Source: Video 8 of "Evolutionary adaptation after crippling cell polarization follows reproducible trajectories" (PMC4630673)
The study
The authors delete BEM1, a polarity gene whose protein recruits Cdc24 and Cdc42 to the membrane, from Saccharomyces cerevisiae (W303), evolve the cells in the laboratory, and rebuild strains with defined gene deletions to study their polarization.

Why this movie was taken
It is one of a series (Videos 4-8) comparing wild type with reconstructed mutants under the same imaging conditions and intensity display. The cells here are bem1∆ bem2∆ bem3∆ nrp1∆ (label in frame: bem1bem3 nrp1bem2). BEM2 and BEM3 encode GTPase-activating proteins for Cdc42; NRP1 encodes an RNA-binding protein. The single greyscale channel is Spa2-Citrine, which marks the polarity site and the cytokinetic ring. Spinning disk confocal; each frame is a maximum projection of seven planes 1 µm apart. Cells grow in a microfluidic chamber with constant medium. Printed clock (hh:mm) runs 00:00 to 07:00; 141 frames imply about 3 min per frame, although the Video 4 caption gives 2 min. No scale bar.

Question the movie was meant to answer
Where and when does Spa2-Citrine concentrate as these cells divide and bud, and how many sites does each cell show?

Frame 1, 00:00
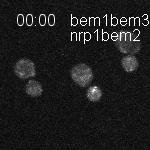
A budding yeast cell must choose one spot on its cortex to grow a bud. Normally Cdc24 loads Cdc42 with GTP, and Bem1 links Cdc24 to active Cdc42, so a small cluster recruits more of itself until one site wins. GTPase-activating proteins, including Bem2 and Bem3, switch Cdc42 off. Spa2, a scaffold of the polarisome that helps organise formin-driven actin cables, gathers at that site and in the growing bud, then moves to the neck at cytokinesis. These cells lack Bem1 but also Bem2, Bem3 and Nrp1, so the movie asks whether weaker inactivation of Cdc42 lets them polarize without the usual feedback, and at how many sites.

At the start, three pairs of a larger and a smaller cell are probably mothers with large buds or recent daughters; fluorescence alone cannot show whether they have separated. Only the smaller cell of the middle pair has concentrated Spa2, in a patch of two or so adjacent foci on the side toward its larger partner. This could be a new polarity site or Spa2 left from division; its persistence or a bud there would decide. Elsewhere Spa2 is mostly diffuse, with faint spots near the cell edge and no clear neck ring, so most cells have no strong polarity site yet.

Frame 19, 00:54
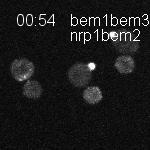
The large cell of the middle pair has settled on one polarity site and is budding, after several trial sites failed. Spa2 gathered briefly beside its smaller partner around 00:06-00:09, then strongly from 00:24. At 00:33 that fading site and a new focus on another flank coexist; by 00:36 the new one has won and only a faint remnant is left at the old place. The winner now fills a small protruding bud while Spa2 in the cell body has dimmed, consistent with clusters drawing on a shared pool.

The smaller partner loses its early patch by 00:15, rebuilds one on a neighbouring flank at 00:18, and loses that too; a brief one on its far side at 00:36 also fails. This daughter has instead enlarged all round, as expected of a G1 cell.

The upper large cell has just made a strong site of its own. A focus on one flank at 00:45 gives way by 00:51 to an intense one on the opposite flank, and its body dims by about 40%, so it looks as committed as the middle cell, though no bud shows. The left large cell has only short-lived foci, the clearest at 00:30-00:33.

Polarity sites thus form without Bem1 but often collapse or relocate. Probably reduced Cdc42 inactivation lets clusters start, while weak feedback delays a stable winner.

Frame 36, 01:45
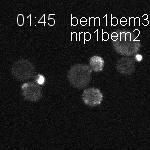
Three mothers have now each committed to a single bud, while a fourth cell has lost a site that looked just as strong. The upper large cell's intense focus holds from 00:51 to about 01:15, weakens by 01:24 and is gone by 01:27, with no bud. Its body dimmed while the focus was strong and brightens again as it fades, as expected if Spa2 returns to a shared pool. Weak foci on another flank at 01:27 and 01:33 also fail. So a dominant cluster lasting about half an hour is not yet commitment here.

In the oldest bud, on the middle large cell, Spa2 goes from filling the bud to a cap on its far side by 01:18, then spreads and dims as the bud enlarges. This fits a switch from tip-directed to all-round growth; no neck ring is evident yet.

The left large cell gathers Spa2 beside its partner at 01:00. By 01:06 two equal foci sit side by side along that flank; they merge into a crescent, and by 01:15 one compact focus remains, from which a bud emerges. In the right pair, the smaller cell's adjacent foci at 01:03 become one by 01:06, which also becomes a bud. Nearby clusters therefore resolve within minutes.

The middle daughter loses a crescent formed around 01:18, and the left daughter's weak site shifts flank. Commitment is variable: probably clusters must pass some threshold before feedback sustains them without Bem1.

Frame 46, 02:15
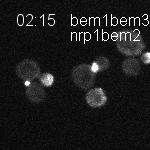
The oldest bud, on the middle large cell, has moved its Spa2 from the bud cortex to the neck, as expected when a cell stops bud growth and prepares to divide. Foci at the neck are faint at 01:48-01:51, clearer at 01:54, and by 01:57 form an intense bar while the bud dims within one frame. In other work Spa2 reaches the division site a few minutes before the actomyosin ring contracts, about when mitotic CDK activity falls (PMC5895073), so a mitotic-exit switch that redirects existing Spa2 is likely. The signal persists at 02:15, but separation cannot be judged from Spa2 alone. Before the neck clears, the mother already makes small trial foci, one on her outer flank at 02:03 and others facing her older daughter at 02:12.

The left daughter, after earlier shifting sites, has tightened a broad, weak patch into one compact focus by 02:00. It now projects beside the mother, probably as a new bud, while the daughter's body dims. The left mother's bud has enlarged and its Spa2 spread out; the right pair's bud concentrates Spa2 in a far-side crescent by 02:06.

The middle daughter loses another focus after 01:54, and the upper large cell still lacks a stable site. Each committed cell keeps one dominant site.

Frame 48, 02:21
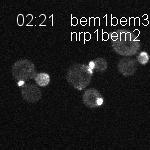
The middle daughter, after repeated failures, has gathered Spa2 into its strongest focus yet, and the site it chose shows how quickly one cluster can replace another. At 02:15 its Spa2 is spread through the cell with weak cortical patches. By 02:18 a compact focus sits on the flank nearer its mother, but by 02:21 that has gone and an intense one occupies a different flank while the cell body dims. Probably competing clusters draw on one pool and the later one wins; rapid movement of a single cluster is also possible. No bud confirms commitment yet.

At the oldest bud's neck, the single Spa2 mass lengthens and then resolves into a large focus and smaller ones toward the mother. This fits the division machinery separating between the two cells, although new polarity sites beside the old neck could look similar. The mother also has a faint focus on another flank, perhaps a new trial site.

The other buds keep growing, and the upper large cell remains without a stable site.

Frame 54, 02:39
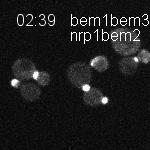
The middle mother has finished one division cycle and begun the next almost at once, so polarizing without Bem1 is not always slow. As its side of the old neck clears at 02:24, Spa2 forms a broad crescent at the faint trial site facing its older daughter. This breaks into unequal foci, and by 02:33 one remains, now large and protruding, probably a new bud. Its newest daughter keeps Spa2 at the old neck until 02:30, then spreads it along its own cortex. These independent pools suggest cytokinesis is complete.

The middle daughter's last site has held and moved outward as a bud, confirming commitment after its earlier failures.

The left mother's bud transfers Spa2 to the neck from 02:30, forming an intense bar by 02:39, and the right pair's bud starts too. All three buds reached this stage roughly 75-95 minutes after site choice, so the variable step is probably polarization. The upper large cell still has no site.

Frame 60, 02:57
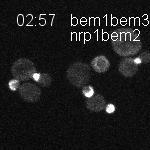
The middle mother and its older daughter are now growing buds side by side, each keeping one Spa2 site. The mother's protrusion is confirmed as a bud: it enlarges against the older daughter, probably pushing it away, and from 02:51 its Spa2 clears on the mother side, leaving a cup at the tip by 02:57. The left daughter's bud also changes from filled to a patchy cortical cap. The older daughter's bud, still filled with Spa2, is less advanced.

The mother's newest daughter behaves differently. Its crescent breaks up, brief foci at 02:45 and 02:48 fail, and by 02:57 Spa2 lines much of its cortex without a site. Newborn yeast daughters usually have a longer G1, so this may be immaturity as much as weak feedback.

In the right pair, Spa2 completes its transfer by 02:42, when the neck brightens and the bud dims within one frame. The left mother's neck bar becomes more compact, perhaps from ring constriction, but neither neck has visibly split. The upper large cell remains diffuse.

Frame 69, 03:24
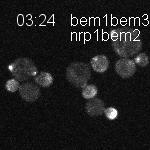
The left and right mothers now split their division machinery, but they differ in what follows. The right pair's neck Spa2 resolves into two foci by 03:06 and the left mother's by 03:15, consistent with cytokinesis handing Spa2 to both cells. The left mother's share fades to a small remnant, and by 03:24 it has a stronger focus on the opposite flank. This resembles the middle mother's quick restart, but no bud confirms it. The right mother loses its share, and weak spots at 03:12 and 03:18 fail. Both new daughters disperse Spa2, though the right one keeps a dimming focus near the old neck.

The middle mother's bud turns its tip cup into an all-round signal between 03:06 and 03:15, probably switching to isotropic growth. The older daughter's bud enlarges but keeps Spa2 biased to its far side.

The middle mother's newest daughter loses a focus at 03:00 and a crescent at 03:12; another weak spot appears at 03:24. The upper large cell starts again: from 03:12 a focus strengthens on the same flank where its first strong site collapsed two hours earlier, which hints at a lingering cue there, with a weaker focus on another flank.

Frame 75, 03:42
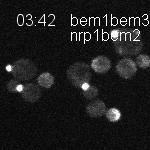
The upper large cell has rebuilt a dominant polarity site, its second after the one that collapsed around 01:24. The focus that began at 03:12 strengthens from 03:27 and is intense by 03:30-03:33, while a second focus on another flank fades and the cell body dims by about a third. This fits two clusters competing for one Spa2 pool. No bud is clear yet, and its first strong site failed at the same place. The left mother's site has also held: its neck remnant is gone by 03:27 and the focus now projects, probably as a bud, supporting a quick restart.

The left daughter and the middle mother begin moving Spa2 to their bud necks at about 03:27-03:30. Both buds dim abruptly between 03:36 and 03:39 as the necks become intense, again suggesting a switch-like redirection. From site choice this took roughly 65-100 minutes, widening the earlier range but still far less variable than the upper cell's wait.

The older daughter's bud keeps growing with Spa2 biased to its far side. The middle mother's newest daughter loses cortical foci at 03:30-03:33, and the right pair's daughter disperses its focus near the old neck.

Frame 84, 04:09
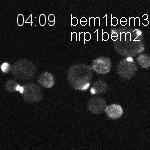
The right mother, unpolarized since dividing, now shows competition between two sites directly. A focus facing the upper large cell at 03:45 gives way to a crescent toward its daughter, which compacts into a focus by 03:54. From 03:57 to 04:03 foci on both flanks coexist, but by 04:06 only the one facing the upper cell remains, and it holds. In cells with Bem1, such overlaps last about 1.5 minutes on average, and Spa2 leaves the losing cluster (PMC4728132), so 6 minutes or more is slow. No bud confirms the winner.

The upper large cell's dominant site does not hold; two flanks take turns. By 03:45-03:54 a rival brightens on a second flank while the first site weakens; by 04:00 the first recovers and the rival dims; by 04:09 the rival leads and the first fades. Even a strong cluster can lose and regain the pool here.

The middle mother and its bud split their neck Spa2 from 04:00 and move apart; the left daughter's neck resolves into two foci by 04:09. The left mother's site is now clearly a growing bud. The older daughter's bud loses its cap and spreads Spa2 evenly by 04:06, yet has no neck signal after about 108 minutes, so budded growth also varies in length.

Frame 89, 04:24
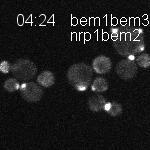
The older daughter's late bud finally moves Spa2 to its neck, so its long growth phase was a delay rather than an arrest. Neck signal appears at 04:12 and forms a bar by 04:18, and the bud dims sharply by 04:21. That is about two hours after site choice, extending the earlier range, yet the transfer itself remains fast.

The upper large cell now carries several sites at once. The flank that led at 04:09-04:18 weakens while its old site recovers and a third focus brightens on another flank, leaving three foci by 04:24. Probably none gains enough of the shared pool to suppress the others.

The middle mother keeps an intense patch that shifts beside the old neck and broadens, while its newborn's share fades and disperses. The patch could be division Spa2 that has not yet dispersed or the start of a new site; only a bud would decide. The left daughter and its newborn draw their foci apart.

The left mother's bud spreads and dims its Spa2, probably entering all-round growth. The right mother's site holds, without a clear bud.

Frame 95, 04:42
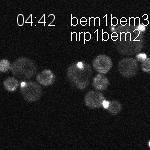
The middle mother abandons the patch beside its old neck and polarizes on almost the opposite flank; the patch was either leftover division Spa2 or a site that failed. It shrinks by 04:33. By 04:36 only a weak remnant is left, while a compact focus dominates the other flank and holds. Probably a new cluster captured the shared pool, although no bud has appeared.

The upper large cell resolves its three-way contest. By 04:36 the flank that had already led at 04:09-04:18 is dominant again, the third focus has disappeared, and the oldest site, strongest at 04:24-04:30, is fading as the cell body dims. Given the earlier reversals, this winner could still collapse.

The right mother's site enlarges and projects outward between its neighbours, probably as an emerging bud. The left daughter keeps Spa2 at the old neck while its newborn disperses its share. The middle mother's older newborn again loses brief foci at 04:36. The late bud's neck remains intense and unsplit.

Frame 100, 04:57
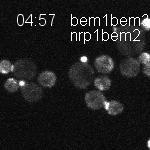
Several cells now turn long-contested polarity sites into growth, while the next divisions proceed. The middle mother's new cluster holds and moves clear of the body by 04:57, confirming a bud opposite the abandoned patch. The upper large cell's winning site also enlarges and moves outward. This is probably its first bud after more than four hours of failed trials, with a faint second focus persisting but not competing effectively. The left daughter's Spa2 beside the old neck stays compact and shifts outward, so it is probably a new bud rather than leftover division Spa2. The bodies of these cells are dim, consistent with capture of the shared pool.

The right mother's bud is confirmed: it enlarges as its Spa2 spreads and becomes patchy. The left mother's bud gains neck signal by 04:54, about 90 minutes after site choice. The late bud's neck dims as the bud brightens, probably returning Spa2 around cytokinesis, though no clean split shows. The middle mother's newborns form only a brief focus and a loose crescent.

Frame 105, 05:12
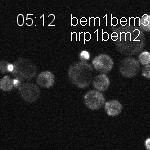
The upper large cell has finally turned a winning site into a bud: it enlarges after 05:03 and spreads its Spa2 by 05:12, while the rival focus fades. The middle mother's bud also grows, its Spa2 becoming a lopsided cap.

The left mother's bud completes the switch to the neck by 05:00, dimming within one frame as an intense bar forms. The bar is more compact from 05:06, perhaps through ring constriction.

The late bud has probably divided: Spa2 clears from the older daughter's side of the neck by 05:00, and the bud then disperses its share. The older daughter forms a streak on another flank at 05:03 and a focus at 05:09, both gone by 05:12. The middle mother's smaller newborn loses a stronger cluster after 05:06, again showing that accumulation does not guarantee commitment.

The left daughter's focus keeps its intensity and place beside the old neck, and from 05:09 its Spa2 covers a larger area, as expected if a small bud is starting to grow there.

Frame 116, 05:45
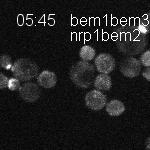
The upper large cell has completed budded growth and is preparing to divide: a faint signal at its bud neck by 05:36 becomes a bright bar by 05:42 and an intense mass by 05:45, as the part of the bud still in view dims. That is about 65-70 minutes after its winning site became dominant at 04:36, or about 95 minutes after that flank first led at 04:09, within the usual range. Its delay of more than four hours therefore lay in polarization, not in the later cycle.

The left daughter's site beside the old neck has swollen into a round bud with Spa2 along its cortex. The left mother's neck Spa2 splits unequally by 05:30, the larger share ending on the bud side while the mother's body brightens, consistent with cytokinesis. The middle mother's bud enlarges, and by 05:45 its cap has spread and dimmed, probably as growth turns isotropic.

The smaller newborn gathers a focus at 05:33 and another on a different flank at 05:39, then loses both by 05:45. Its neighbours hold no lasting site, so forming a cluster remains easier than stabilizing one.

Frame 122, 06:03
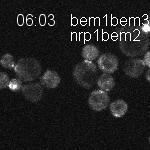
The unbudded cells of the middle cluster are all attempting to polarize, and most still fail. The middle mother's larger newborn forms a focus facing its smaller sibling at 05:48, loses it, re-forms it there from 05:54 to 06:00, then has only loose cortical patches on another flank by 06:03. Reuse of one location suggests a lingering local cue, though chance is possible. The smaller newborn's intense cluster at 05:54 is gone by 06:00. The older daughter has two foci at 05:57, but neither lasts. Its own newborn holds a site on its outer flank from 05:54, still without a bud. Even strong clusters therefore fail, probably because weak feedback does not sustain them.

The middle mother's bud gains neck Spa2 at 06:00, about 85 minutes after site choice, but has not dimmed abruptly. The upper large cell's neck remains intense and unsplit. The left mother's newborn loses most of its neck share, while the left daughter's bud compacts its cortical signal into a bright patch, so its growth probably remains polarized.

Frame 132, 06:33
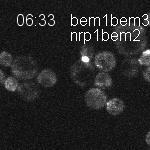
The middle mother's bud shows that early neck recruitment and the final transfer are separate steps. Its neck holds only a weak Spa2 line until 06:18, when a focus also forms in the bud beside it. By 06:24 the neck is intense and the bud has dimmed, about 105 minutes after site choice. A slow lead-in then gives way to a rapid shift, probably at mitotic exit.

Its unbudded neighbours keep failing. The older daughter's focus at 06:09-06:12 and the smaller newborn's at 06:12 are gone by 06:18. The older daughter's newborn abandons its outer site by 06:09, then builds a stronger one facing its parent at 06:24, which weakens. The larger newborn gathers a focus at 06:33 near its loose patches of 06:03 rather than at the sibling-facing spot it used before that, so any lingering cue is imprecise.

The left daughter's bud disperses its patch by 06:12 and enlarges, fitting isotropic growth. The upper large cell's neck signal is lost by 06:33, probably after cytokinesis. The right mother's old bud has carried a small focus since 06:06 where it meets her, probably early neck Spa2, and at 06:33 an intense patch appears on its far side. This could be a late bud cap, a new site, or a neighbour's signal.

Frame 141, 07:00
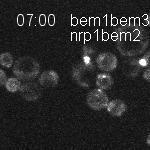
The older daughter comes close to committing and then fails, consistent with feedback too weak to secure a site without Bem1. Two weak patches facing the smaller newborn become one focus by 06:42, which grows intense by 06:51 as the cell body dims. At 06:57 the focus shrinks and the body brightens again, and only a remnant is left at 07:00. The larger newborn keeps its modest focus until 06:54 and then loses it. The smaller newborn drops a crescent after 06:48 and gains a new focus at 07:00, whose fate is unknown. The older daughter's newborn repeatedly loses sites facing its parent. The upper large cell, now without its neck signal, makes a single brief focus at 06:42.

The right mother's bud makes a fast transfer to its neck. Between 06:36 and 06:39 the far-side patch disappears as an intense mass forms exactly where the small mother-facing focus had sat, so the patch was probably a late bud cap rather than a new site. Neck transfer then came over 2.5 hours after site choice, the longest budded phase seen, though the bud lies partly outside the field.

The middle mother's neck stays intense without a clear split.

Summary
Yeast without Bem1, Bem2, Bem3 and Nrp1 can still polarize, bud and divide, but unreliably. Spa2 repeatedly clusters on the cortex, and many clusters vanish or are replaced. When a strong one forms, the cell body dims; when it fails, the body brightens again, consistent with clusters competing for a limited pool.

The middle mother shows the cycle best. It settles on a site at 00:33-00:36, forms a bud-tip cap by 01:18, moves Spa2 to the neck by 01:57, and splits that signal around 02:21. It has a new site by 02:33. The upper large cell instead fails for over four hours. It loses an intense site after 00:51-01:24, rebuilds one at the same place by 03:30, and then alternates between flanks. Its winner leads at 04:09, is overtaken, dominates from 04:36, and reaches the neck stage by 05:42. Most buds needed about 65-120 minutes between site choice and neck transfer, with one probable case over 2.5 hours. At 07:00 several cells remain unpolarized or hold only weak foci. Probably reduced Cdc42 inactivation lets clusters start, while weak feedback often fails to sustain them.

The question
The movie answers this partly. Where is clear: Spa2 concentrates at the future bud site, then in the bud, then at the neck, where it splits or disperses (middle mother, 00:33-02:24). When varies: some mothers repolarize within minutes of division, others take hours. As for number, each bud grows from one dominant site. Unbudded cells may briefly show several: two in the middle mother at 00:33, two in the right mother at 03:57-04:03, three in the upper cell at 04:24, all resolving to one.

Saturated, projected signal and 3-minute sampling may hide weak or short-lived sites; the frame label covers part of the upper cell, and background rises after about 05:50. Without a membrane or septin marker, separation and some site ownership stay uncertain. The companion movies opened print 2 minutes per frame and this one 3, so each printed clock is best trusted for its own movie. A few cells per movie cannot give rates.

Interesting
1. Strong clusters can collapse after depleting the cell body (upper cell, 00:51-01:27; older daughter, 06:51-07:00). The collapse is clear; the cause is a guess. In cells that have Bem1, Cdc24 recruited before cell-cycle entry makes a metastable Cdc42 site that seems not to need Bem1 and is easily displaced, while Cdk1 activation makes sites stable (PMC5536948). Failed sites here may be of that early kind, with budding possible only once Cdk1 is active. Imaging a Cdc42-GTP reporter, septins and a Start marker such as Whi5 with Spa2 would test this.

2. Newborns wait long. The middle mother's first newborn separates around 02:24 and has no bud by 07:00, and three other newborns that stay in view do not bud either, while mothers can restart within about 15 minutes. Missing Bem1 may not be the reason: in the wild-type movie of this series, two newborns that divide by about 00:16 first bud near 06:00. Size, a long G1 or chamber conditions could explain both. What differs more clearly is how often strong clusters form and fail while cells wait; following many cells with Whi5 would separate the two.

3. Failed sites recur at one place. The upper cell rebuilds its lost site on the same flank two hours later (00:51, 03:12), and the middle mother's failed site facing her older daughter (00:24-00:33) is where her next bud forms (02:24-02:33). Landmarks from earlier divisions might bias them, but confidence is low given few cells, and the larger newborn's foci return only approximately. Bud-scar staining and RSR1 deletion would test this.

